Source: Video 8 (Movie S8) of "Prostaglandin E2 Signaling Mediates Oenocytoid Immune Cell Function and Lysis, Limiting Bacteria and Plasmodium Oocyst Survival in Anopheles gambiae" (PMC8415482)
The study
The authors identify a putative receptor for the lipid signal prostaglandin E2 (PGE2) in the malaria mosquito Anopheles gambiae, and test what PGE2 and this receptor (AgPGE2R) do in its blood cells (hemocytes), including oenocytoids, a non-phagocytic type.

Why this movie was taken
It is one of a set filming oenocytoids ex vivo after 1xPBS or PGE2, from GFP-silenced (control) or PGE2R-silenced mosquitoes. Here an oenocytoid perfused from a female injected with dsRNA against AgPGE2R 4 days earlier is filmed after adding PGE2 to a final 2 µM. Single panel, transmitted light on a Nikon 50i, no fluorescent marker; the cell is in liquid under a coverslip. The film opens with a title card, is sped up, and has a running clock (hours:minutes:seconds) at lower left, reading 00:10:24 at the end. Scale bar 10 µm.

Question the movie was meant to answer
How does the oenocytoid's appearance change, if at all, over time after PGE2 is added when the receptor has been silenced?

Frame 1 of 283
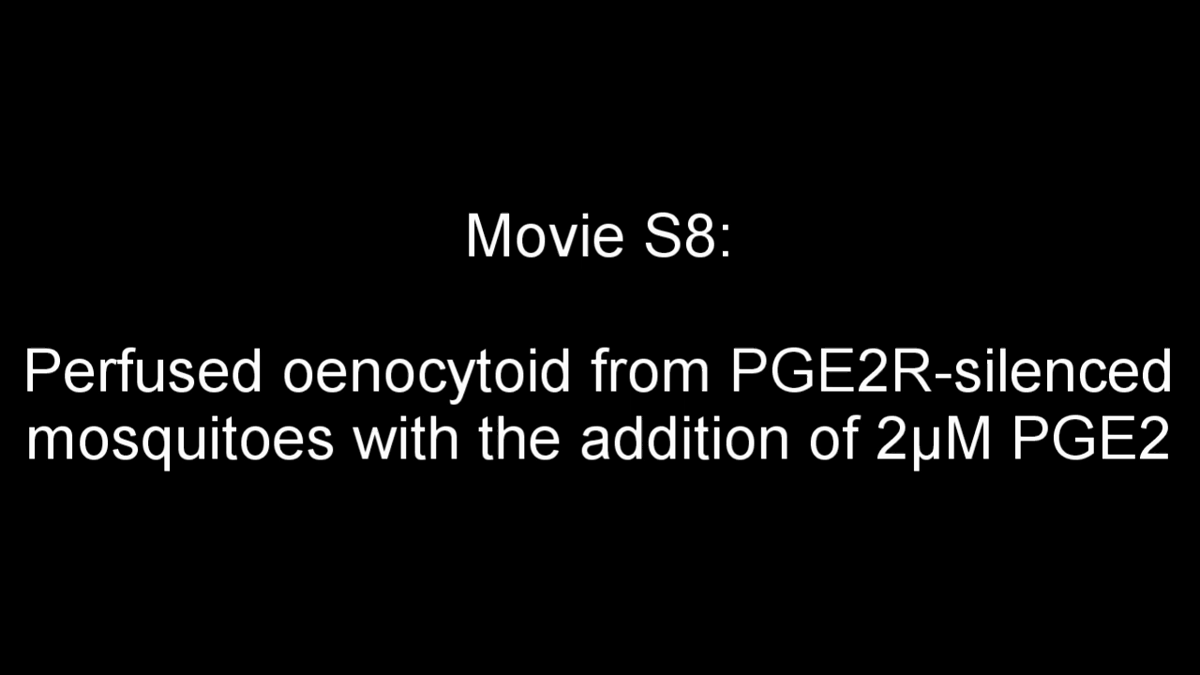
The system is a single oenocytoid, one of the non-phagocytic blood cells that circulate in the mosquito's hemolymph. In insects generally, oenocytoids are rounded cells that make and store prophenoloxidases, the inactive enzymes behind melanization. These proteins lack a conventional secretion signal, so in moths and flies the related cells release them largely by rupturing. In the moth Spodoptera, a PGE2 receptor found in oenocytoids triggers that rupture: silencing the receptor reduces lysis, and so does silencing NKCC1, an ion cotransporter thought to draw water into the cell (PMC7912528).

The experiment asks whether the Anopheles cell depends on AgPGE2R in the same way. Four days after dsRNA injection, receptor mRNA should be reduced, and existing receptor protein probably diluted or turned over, although knockdown is rarely complete. If AgPGE2R carries the signal, 2 µM PGE2 should have little effect on this cell. Swelling, blebbing or loss of contents would instead suggest residual receptor, another PGE2 target, or stress from life outside the body, which the PBS and GFP-silenced films help to separate.

The cell's state is still unknown: this frame is only the title card, naming the silenced receptor and the PGE2 dose, so the cell's starting shape, membrane and granularity must come from the first live frames.

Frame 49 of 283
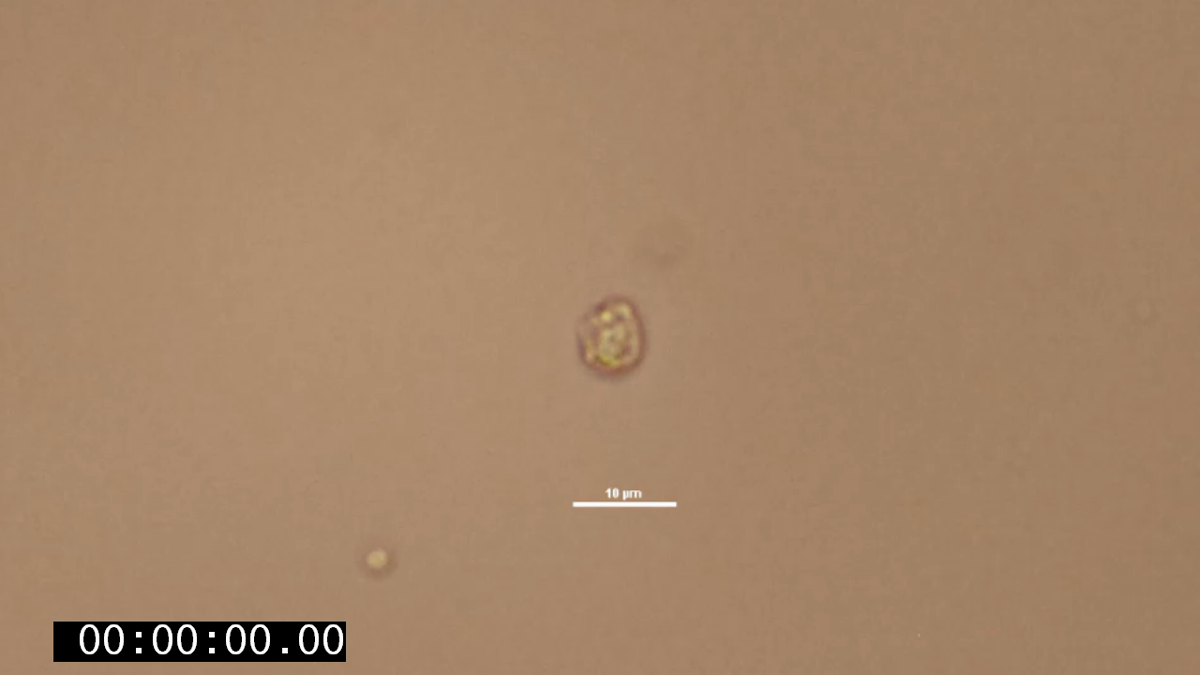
The oenocytoid starts the recording as an intact, unspread cell, so this is the baseline for judging its response to PGE2. It is rounded to slightly oval, about 7 by 8 µm, with no filopodia or spreading, as expected of a non-adhesive hemocyte. A dark rim encloses it almost completely, though one flank is fainter and slightly uneven. No balloon-like bleb or spilled contents is visible, so the plasma membrane is probably still holding its cytoplasm and any stored prophenoloxidase.

The interior is packed with refractile bodies, meaning material denser than the surrounding cytosol. These could be granules, vesicles or lipid droplets; without a marker, they cannot be equated with prophenoloxidase.

The clock reads zero, but PGE2 was added before filming by an unstated delay, so very early signalling may already have occurred. One time point cannot show whether silencing blocked the response; later swelling, loss of refractile content or rim rupture would argue against a full block.

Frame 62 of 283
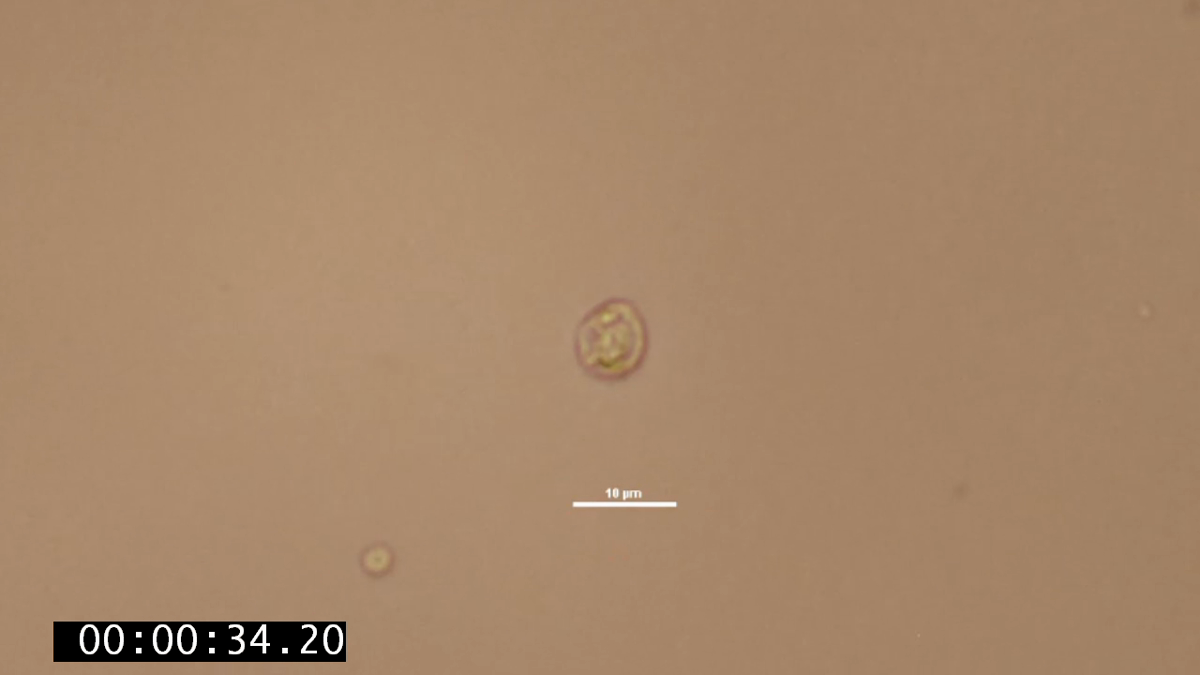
The oenocytoid has held its shape and contents through the first 34 seconds of recording. It is still about 7 by 8 µm, without a bleb, spreading or spilled material, so there is no sign yet of the net water entry that would swell it towards lysis. Its refractile bodies also remain packed inside. Their contrast, and that of the rim, shifts briefly around 5 seconds, but a separate small particle blurs with them, so this is refocusing rather than a cell response. The flank I described as faint and uneven now shows a more continuous rim, so that gap was probably also a focus effect.

This stability fits weakened PGE2 signalling after receptor silencing, but does not establish it. G protein-coupled receptors can raise cAMP or calcium within seconds, invisibly here, while ion and water movements large enough to reshape a cell may take minutes.

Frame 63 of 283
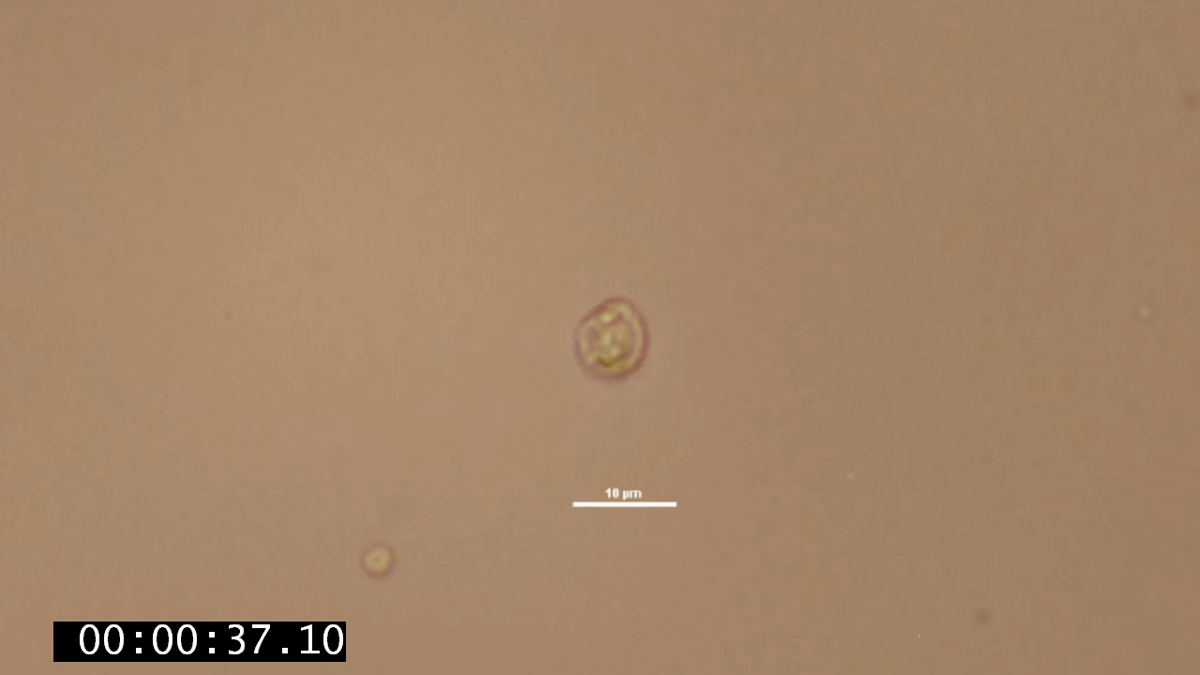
The oenocytoid did not visibly change in these 3 seconds (clock 34 to 37 s). It keeps the same outline and a continuous rim, and its refractile bodies hold broadly the same arrangement, with only slight contrast differences no larger than the earlier focus shifts. If water were flooding in, the cytoplasm should dilute and the bodies would probably spread apart and begin to jostle; two frames show no sign of that, though they cannot rule out small movements.

The cell is therefore still probably controlling its volume and retaining its contents more than half a minute into recording. So short an interval adds little to the case that silencing AgPGE2R blunts the PGE2 response, because a slower response could still follow.

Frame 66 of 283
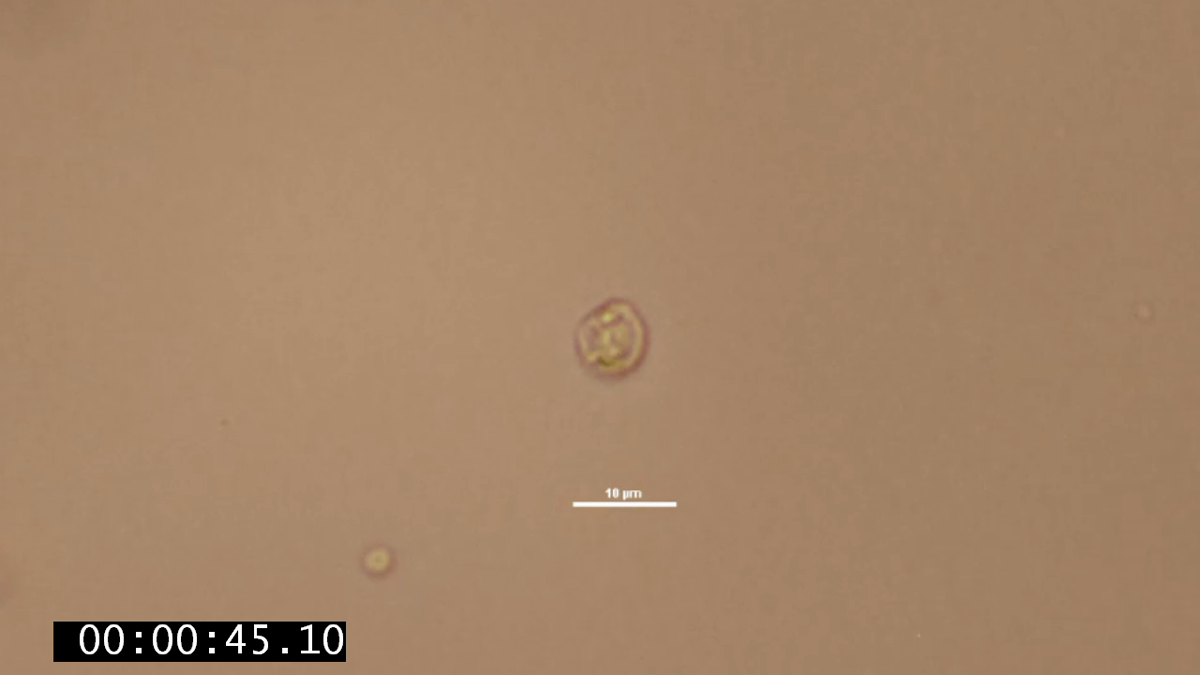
The oenocytoid again shows no visible change over these 8 seconds (clock 37 to 45 s): its outline, rim and size hold, with no bleb or spilled material. The larger refractile bodies also keep their places relative to one another throughout, which strengthens the earlier, tentative reading that they are not jostling. They are probably held by a crowded cytoplasm or cytoskeleton that has not been diluted by incoming water, although movements below this resolution, or between exposures about 3 seconds apart, would be missed.

The cell is therefore probably still balancing ion and water movement across its membrane at three-quarters of a minute into recording. That is what weakened AgPGE2R signalling predicts, but a cell with normal receptor levels might look the same this early, so the later minutes and the GFP-silenced film carry the real test.

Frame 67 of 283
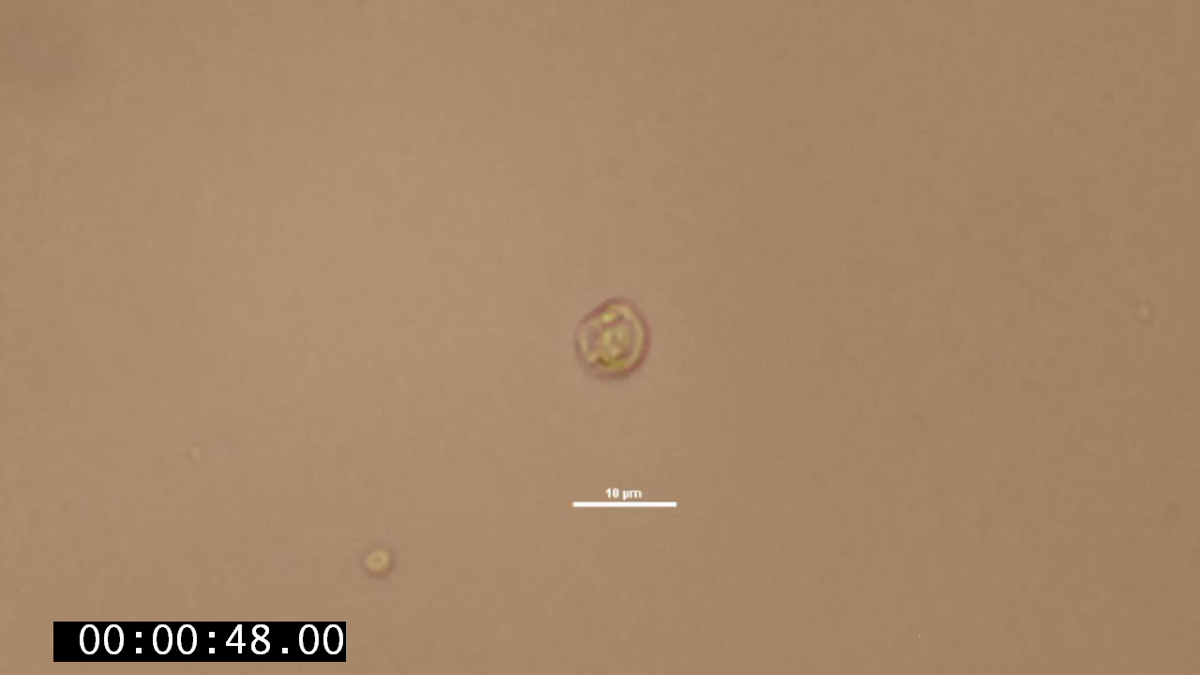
The oenocytoid did not visibly change in these 3 seconds (clock 45 to 48 s): it keeps its size, its continuous rim and the arrangement of its larger refractile bodies, with no bleb or released material. Slight differences in contrast inside the cell are within the earlier focus flicker.

The cell is therefore probably still holding its volume and its contents. Tiny specks in the surrounding fluid do come and go or shift between these frames, so the medium is mobile, while the cell stays in place and its bodies stay put. That fits bodies held in a crowded cytoplasm, though they are larger than the specks and would move less anyway. The interval adds no new evidence on whether silencing AgPGE2R blocks the response, since a slower one could still follow.

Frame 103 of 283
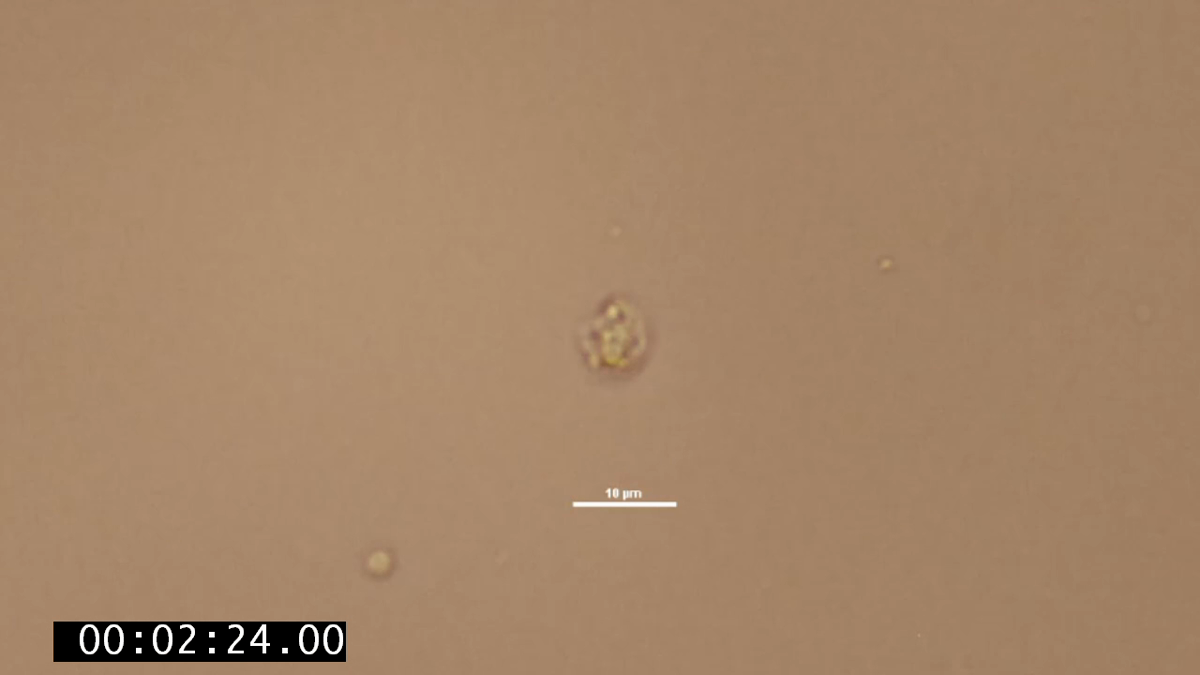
The oenocytoid begins to change in this interval (0 min 48 s to 2 min 24 s), although it does not burst. From about 1 min to just after 2 min, the rim on the flank opposite the weak one loses nearly half its darkness. The separate small particle keeps most of its contrast over that time, so focus alone does not explain the loss; a brief refocus near 2 min 19 s adds some softness at the end. The cell also lengthens slightly, its outer edge going from about 8.9 to 9.6 µm, and two refractile bodies at its opposite ends move apart, from about 4.2 to 5.2 µm. The pale compartment on the weak flank becomes rounder and clearer, and one of these two bodies comes to lie right at the cell's edge beside it.

The cytoplasm is therefore probably being diluted or rearranged. Modest water entry would lengthen the cell, spread the bodies and bring its refractive index closer to the medium's; leaking protein would also weaken the edge. No balloon-like bleb or spilled material is visible. A mild early response through residual AgPGE2R would fit, and so would stress outside the body. If the rim keeps fading while the particle stays sharp, membrane or cytoplasmic change becomes more likely still.

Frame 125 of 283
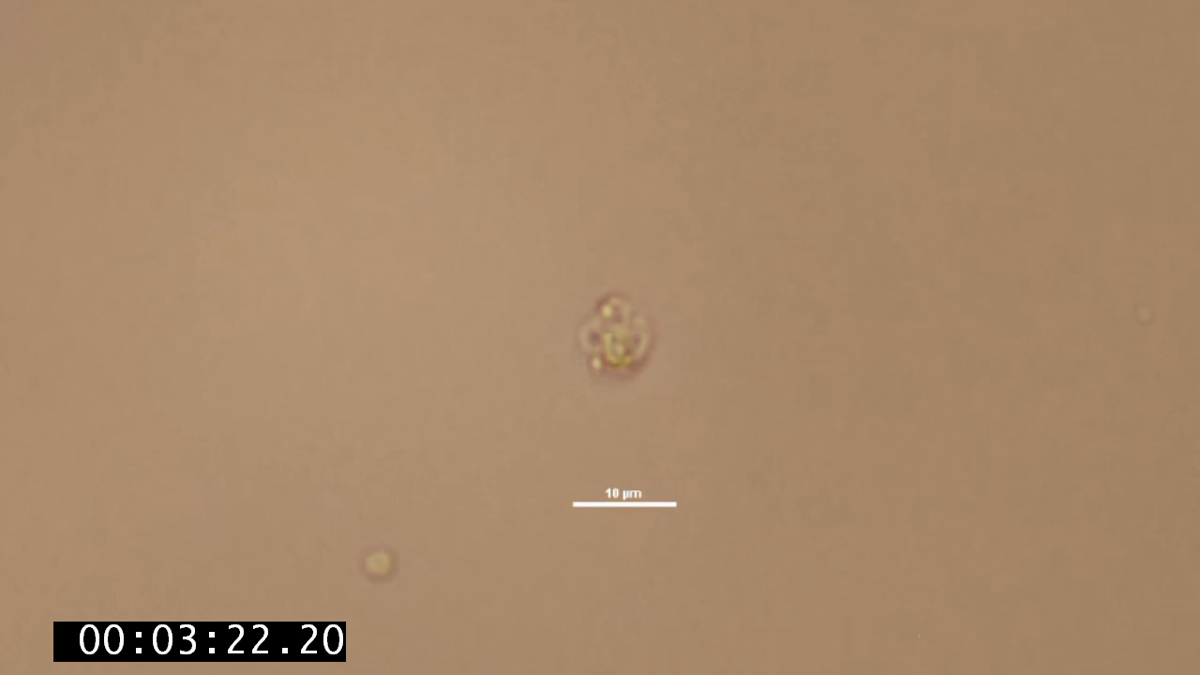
The oenocytoid largely pauses between 2 min 24 s and 3 min 22 s: the rim on the flank opposite the weak one stops fading, the outer length stays near 9.6 µm and the two end bodies remain about 5.3 µm apart. There is no balloon-like bleb and no cloud of released material. The earlier slight lengthening has therefore neither reversed nor run on towards lysis.

Its outline has become less smooth. Near the weak flank a shallow notch now separates the upper end from a rounded, pale, bright-bordered compartment, so that side looks lobed, and the rim at the upper end is a little weaker. The compartment was already recognisable earlier and partly stands out because focus recovers at the start of the interval, but the notch then persists.

The pale areas could be vacuoles, vesicles pressing against the membrane, or shallow surface bulges; transmitted light cannot separate these. A local loosening of membrane from the actin cortex, or redistribution of water inside the cell, could produce the lobe without further swelling. Residual AgPGE2R signalling or stress from life outside the body might cause that. Silencing remains compatible with a blunted response, but this cell is not static.

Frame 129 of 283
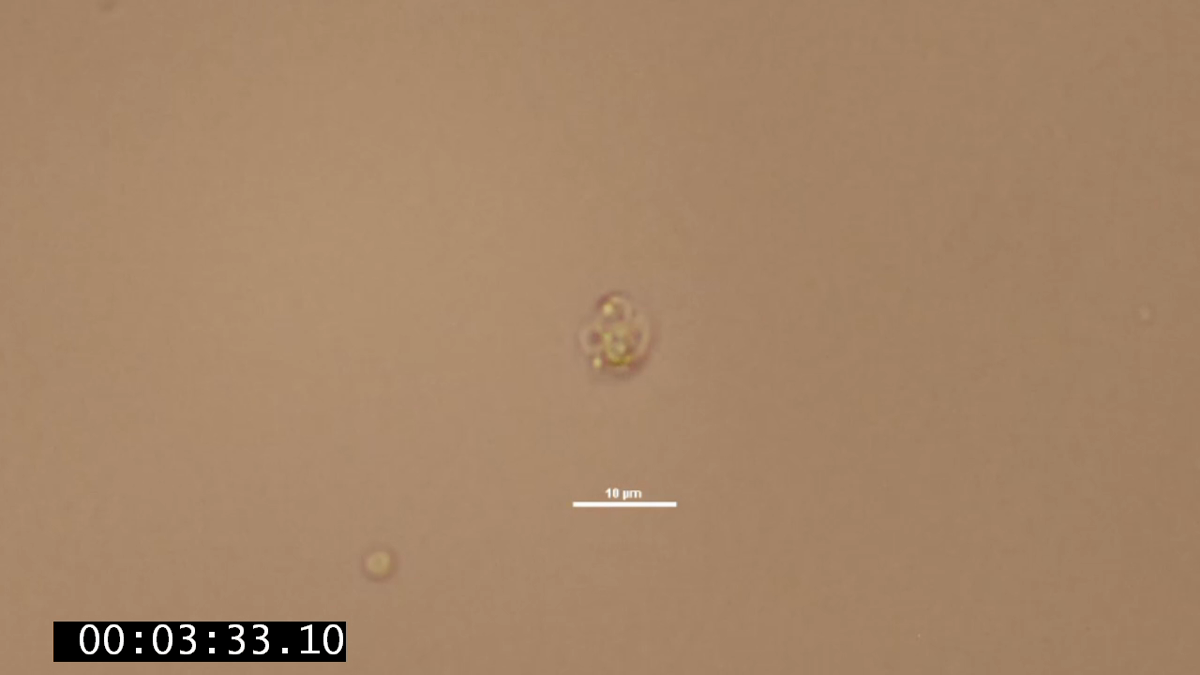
The oenocytoid did not visibly progress over these 11 seconds (3 min 22 s to 3 min 33 s). It keeps its slightly lengthened form, its outer edge near 9.6 µm, and shows no released material, so there is no sign of further net water entry.

The paler, bright-bordered areas and the slightly lobed flank persist in the same places in every frame, with only small flickers in contrast. They are therefore more likely lasting features of the cell than momentary fluctuations. In other animal cells, a pressure-driven bleb typically inflates within seconds to half a minute as membrane detaches from the actin cortex. The lobe shows no such growth here, which makes an actively inflating bleb less likely, but a stable shallow bulge or a vacuole beneath the membrane remains possible.

The remodelling seen earlier is thus slow or paused, still compatible with blunted AgPGE2R signalling, though this interval is too short to test that.

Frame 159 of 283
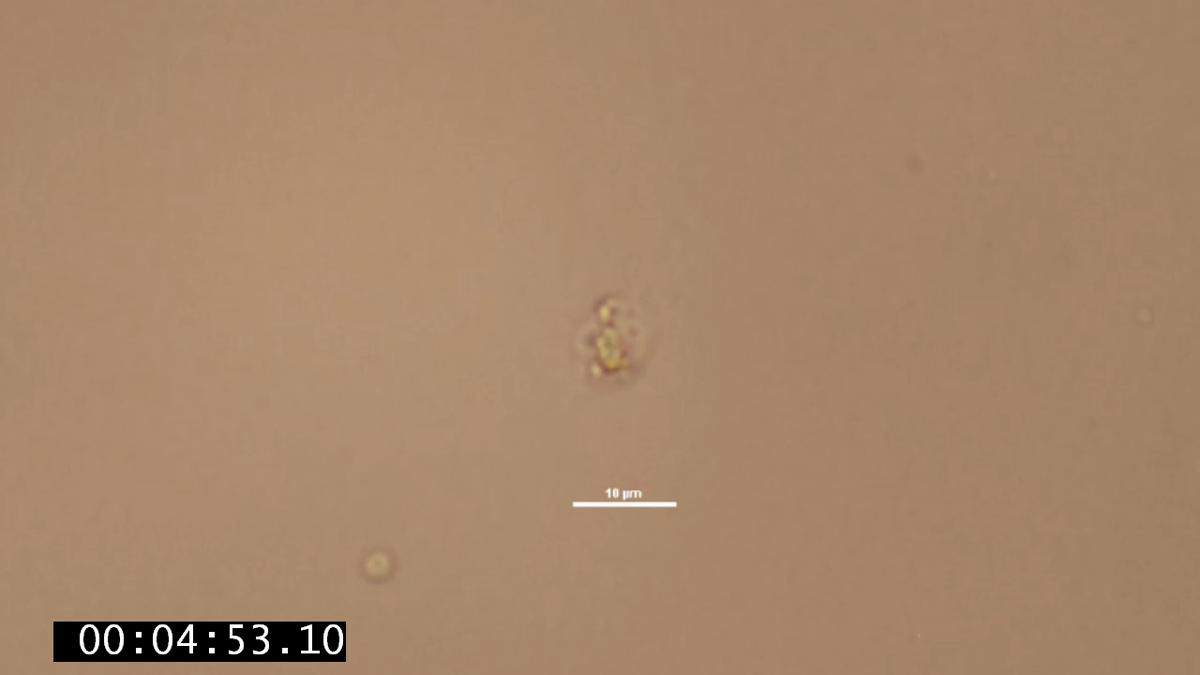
The oenocytoid is probably losing the difference in density between its cytoplasm and the medium, which weakens the case for a fully blocked response. Between 3 min 33 s and 4 min 53 s, after the pause, its rim on the flank opposite the weak one loses about two thirds of its remaining darkness, and the peripheral cytoplasm there becomes almost as pale as the fluid. The refractile bodies remain, now looking like an irregular column, but the two end bodies move farther apart, from about 5.3 to 5.9 µm, and the faint outer edge lengthens to about 10 µm, mostly beyond the lower clump. Dips in contrast near 3 min 55 s and 4 min 5 to 13 s also affect the separate particle and reverse, so those are focus; the particle is clear again at the end while the rim is not.

That was the test I set earlier, so cytoplasmic or membrane change is now more likely than drift alone. Water entry with dilution fits the lengthening, and leakage of soluble protein through a permeable membrane fits the fading; flattening onto the glass could give both. I see no sudden burst or expelled cloud, so lysis in the explosive sense is unproven, but the cell is probably no longer holding all its contents. Residual AgPGE2R signalling or ex vivo stress could be responsible.

